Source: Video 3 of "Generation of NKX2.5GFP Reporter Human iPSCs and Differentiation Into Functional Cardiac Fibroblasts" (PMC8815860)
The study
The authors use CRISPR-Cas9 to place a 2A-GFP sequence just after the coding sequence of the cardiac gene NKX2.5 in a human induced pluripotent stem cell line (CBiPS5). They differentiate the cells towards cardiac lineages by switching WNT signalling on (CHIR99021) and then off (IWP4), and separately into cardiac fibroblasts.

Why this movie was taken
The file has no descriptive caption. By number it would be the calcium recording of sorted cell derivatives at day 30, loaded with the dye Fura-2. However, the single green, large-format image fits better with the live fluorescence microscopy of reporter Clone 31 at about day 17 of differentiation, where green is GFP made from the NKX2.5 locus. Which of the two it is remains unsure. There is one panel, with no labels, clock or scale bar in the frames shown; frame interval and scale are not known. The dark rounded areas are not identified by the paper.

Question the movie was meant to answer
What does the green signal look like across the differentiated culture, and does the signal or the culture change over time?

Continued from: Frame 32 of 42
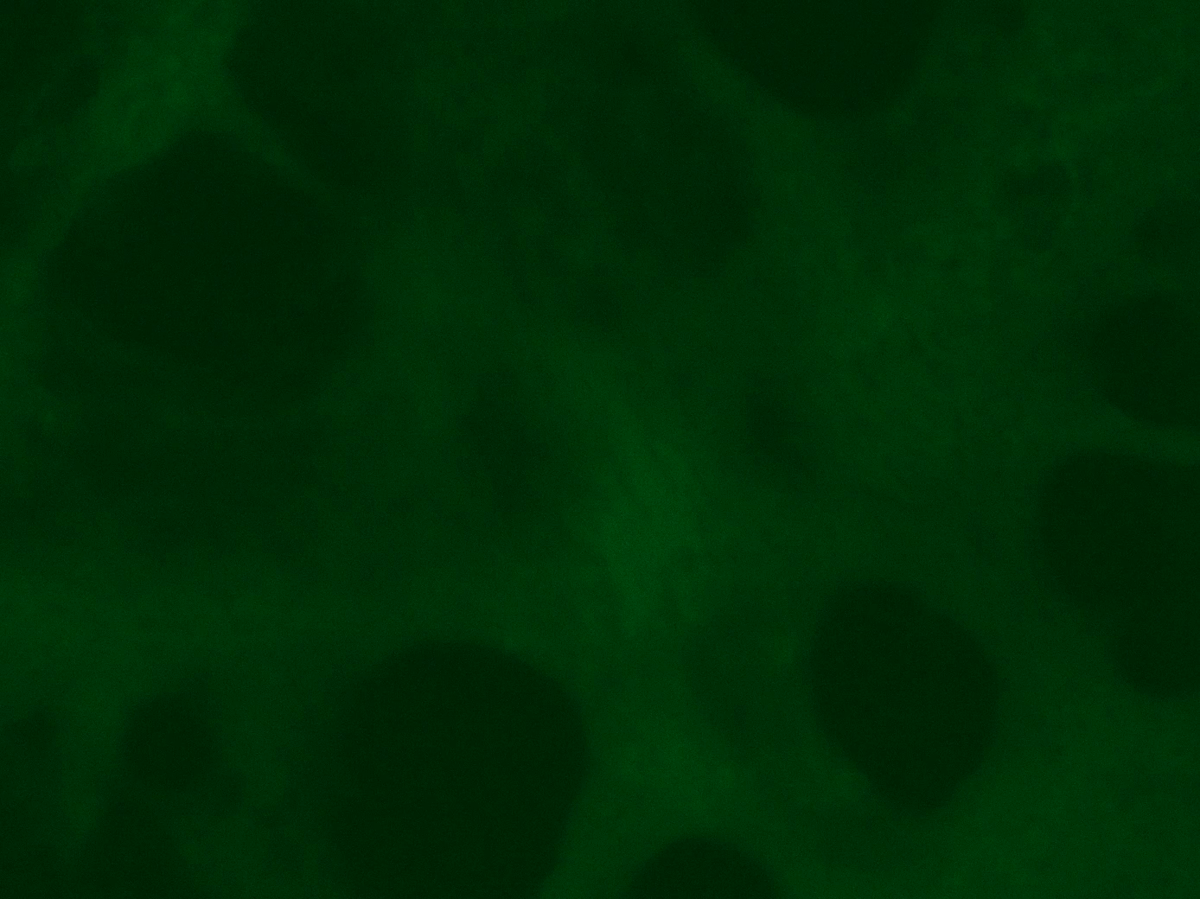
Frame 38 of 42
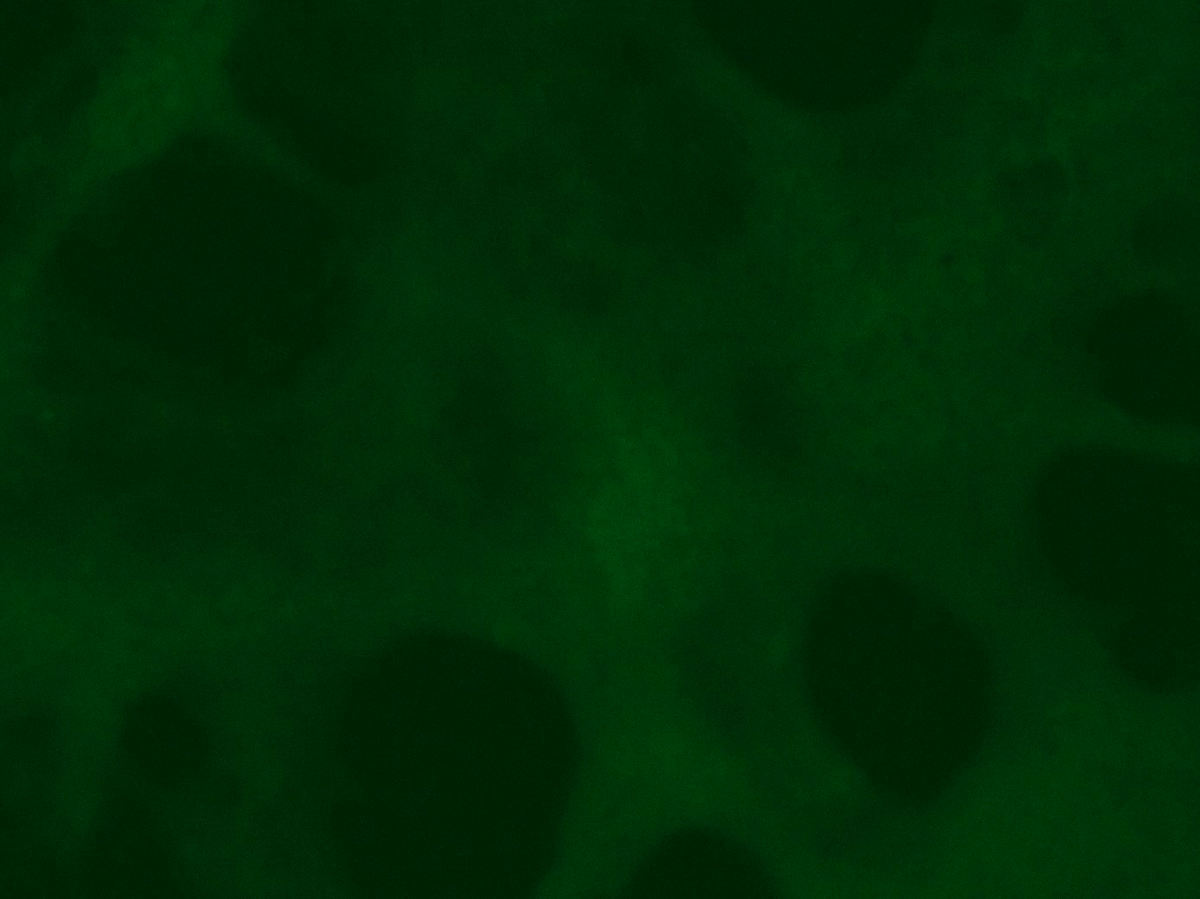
The sheet is still beating in its original regional order, so its cardiomyocytes probably remain coupled in a stable pattern. In the latest beat, the upper tissue and the inner edge of the large left gap pull down and right first. The tissue around the lower-right and right-hand gaps makes most of its shift one interval later, and then both regions recoil together within one interval. Recoil fast enough to fit one interval would need prompt calcium removal and elastic return.

No net inward shift of the lower-right gap's far edge is caught during the early pull this time, yet the gap still shortens. The inward swing may have come and gone between frames, so its absence does not decide between leftover recoil and active shortening across that region.

The tissue ends slightly further up and left than at the last rest described, close to its layout just before this beat, which suggests fuller relaxation, not remodelling. The streaks in the central band look blurrier, as they also do in other frames near rest, probably because the tissue moves through focus or moves fast during exposure, so their alignment need not have changed. The signal shows no beat-locked flash, which still favours GFP.

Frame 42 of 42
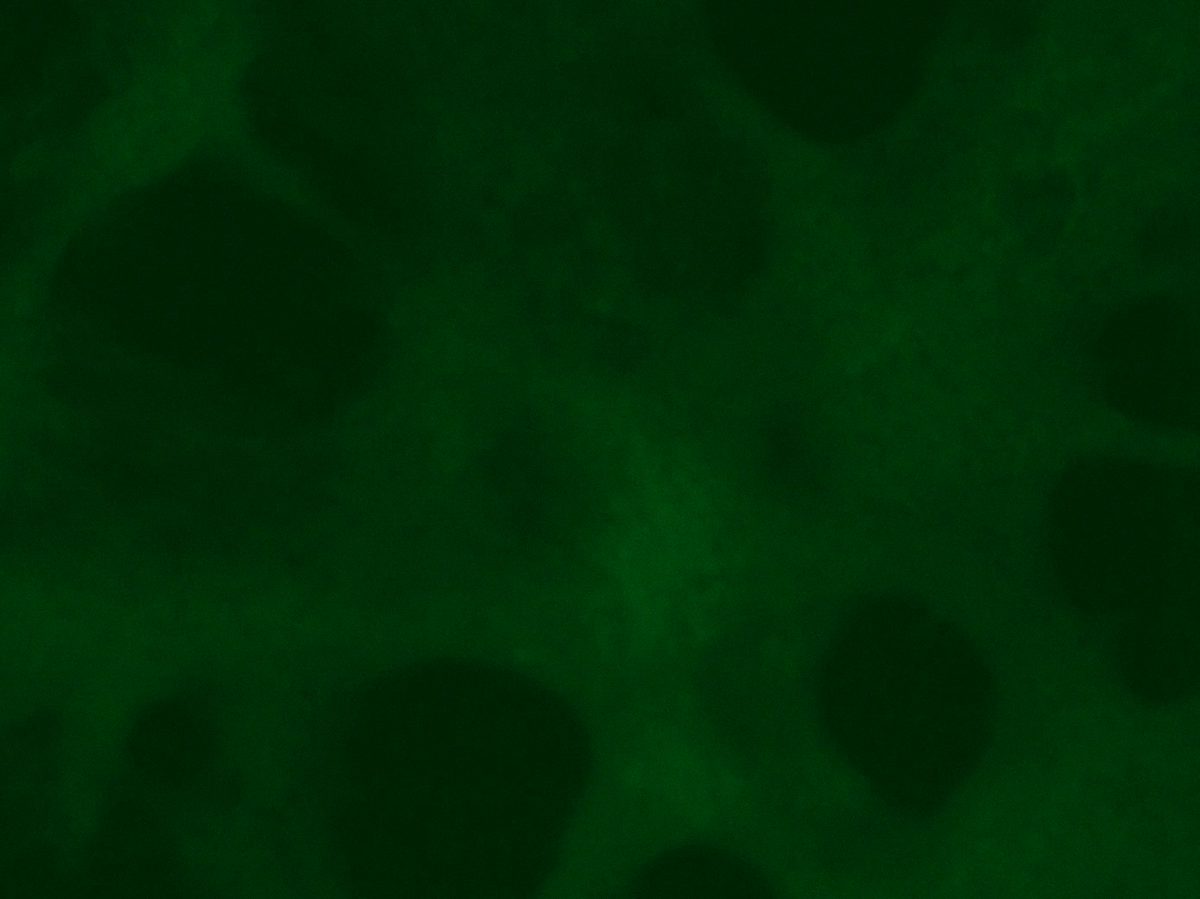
The sheet finishes one beat and is well into another when the movie ends, so its cardiomyocytes probably remain coupled and keep contracting with no detectable loss of strength. Upper tissue and the inner edge of the large left gap again swing down and right first. They then slow or start back while tissue around the lower-right gap continues outward for another interval. In the next interval that tissue recoils past its resting position, with the upper region still about half displaced, before the new pull shifts both. The joint recoil in the previous note is therefore not a fixed feature; sparse sampling probably catches regions with staggered relaxation at different beat phases.

The lower-right gap ends shortened and the broad lower gap wider than at rest, matching a contraction phase rather than remodelling. Streaks reappear somewhat sharper in the central band, supporting an imaging explanation for their blurring.

Across the movie, the gaps and signal pattern persist while the tissue moves. The signal above the empty gaps falls by only a few per cent and never flashes, so stable NKX2.5-driven GFP is much likelier than Fura-2.

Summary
The culture is a connected cardiac sheet that beats spontaneously throughout the movie. Its cardiomyocytes probably fire together through gap junctions, shorten by actomyosin, and pull on neighbours through junctions and matrix. Upper tissue swings down and right first (frame 2), tissue around the lower-right gap follows (frame 3), and the sheet recoils (frame 4), the far edge of that gap overshooting inward.

Tracked tissue returns about every 2.84 frames, or roughly 14 beats. Without a clock this gives no rate, and faster beats could be aliased; if so, even the regional order could be reversed. Because the rhythm does not divide evenly into frames, successive beats are caught at drifting phases, so recoil looks joint in frames 18 and 38 but staggered in frames 24 and 42. Laid on one cycle, motion lags progressively from the upper tissue through the central band to the far side of the lower-right gap, by about a seventh of a beat.

Excursions stay similar to the end, and the gaps return to their outlines, so neither failing contraction nor remodelling is evident. The lag could reflect activation, stiffness or anchorage; in other human iPS-derived sheets, contraction order did not always match excitation order [PMC7511828].

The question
The signal is weak, diffuse and uneven, stronger in bands between dark areas, as frame 1 shows; single cells are not resolved. The companion transmitted-light view of the same field shows most of these areas to be bare floor with debris, while the large left one holds rounded cell clumps that hardly move. The culture changes position with every beat (frames 2 to 4) but returns to nearly the same layout (frames 1, 18 and 38).

The signal pattern moves with the tissue. The central band brightens by only about 8% above gap level during the pull, and other tissue less, which compaction or focus could explain; the paper's calcium-like recording swings several-fold. Tissue and empty gaps both dim by several grey levels, but tissue brightness above the gaps falls only about 2 to 5%, so most of the loss is background. Stable NKX2.5-driven GFP is therefore much likelier than Fura-2, though no label confirms it. GFP marks activity of the locus, not contraction itself: in mouse cultures with a similar reporter, a few non-beating cells also glowed [PMC2430532].

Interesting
1. The far edge of the lower-right gap swings both ways in the cycle: inward of its frame-1 position in frames 4, 7, 10, 21, 24, 27 and 41, outward in frames 3, 6, 23 and 40. On the folded cycle, the inward swing comes just as upper tissue starts outward, within about a twentieth of a beat, and the gap shortens from about 230 to 210 pixels. This convergence suggests shortening of cells between the two regions, but late recoil of a lagging region would look similar. Its absence near frames 15 to 19 and 35 to 38 fits missed phases. Confidence is moderate; faster imaging with displacement mapping and a contraction blocker would test it.

2. The beat interval is nearly constant, with almost the same layout recurring every 17 frames, suggesting one dominant pacemaker. Confidence is moderate to high for regularity and low for its source. Voltage-dye mapping, with a gap-junction blocker, could locate the source and test coupling.

3. Fine streaks in the signal-rich central band (frames 16, 33 and 36) may be aligned cardiomyocyte bundles concentrating force between gaps; they blur near rest. Confidence is low. Staining for alpha-actinin and GFP, with confocal sectioning, would show whether expressing cells align there, and what the low-signal clumps in the large left area are.

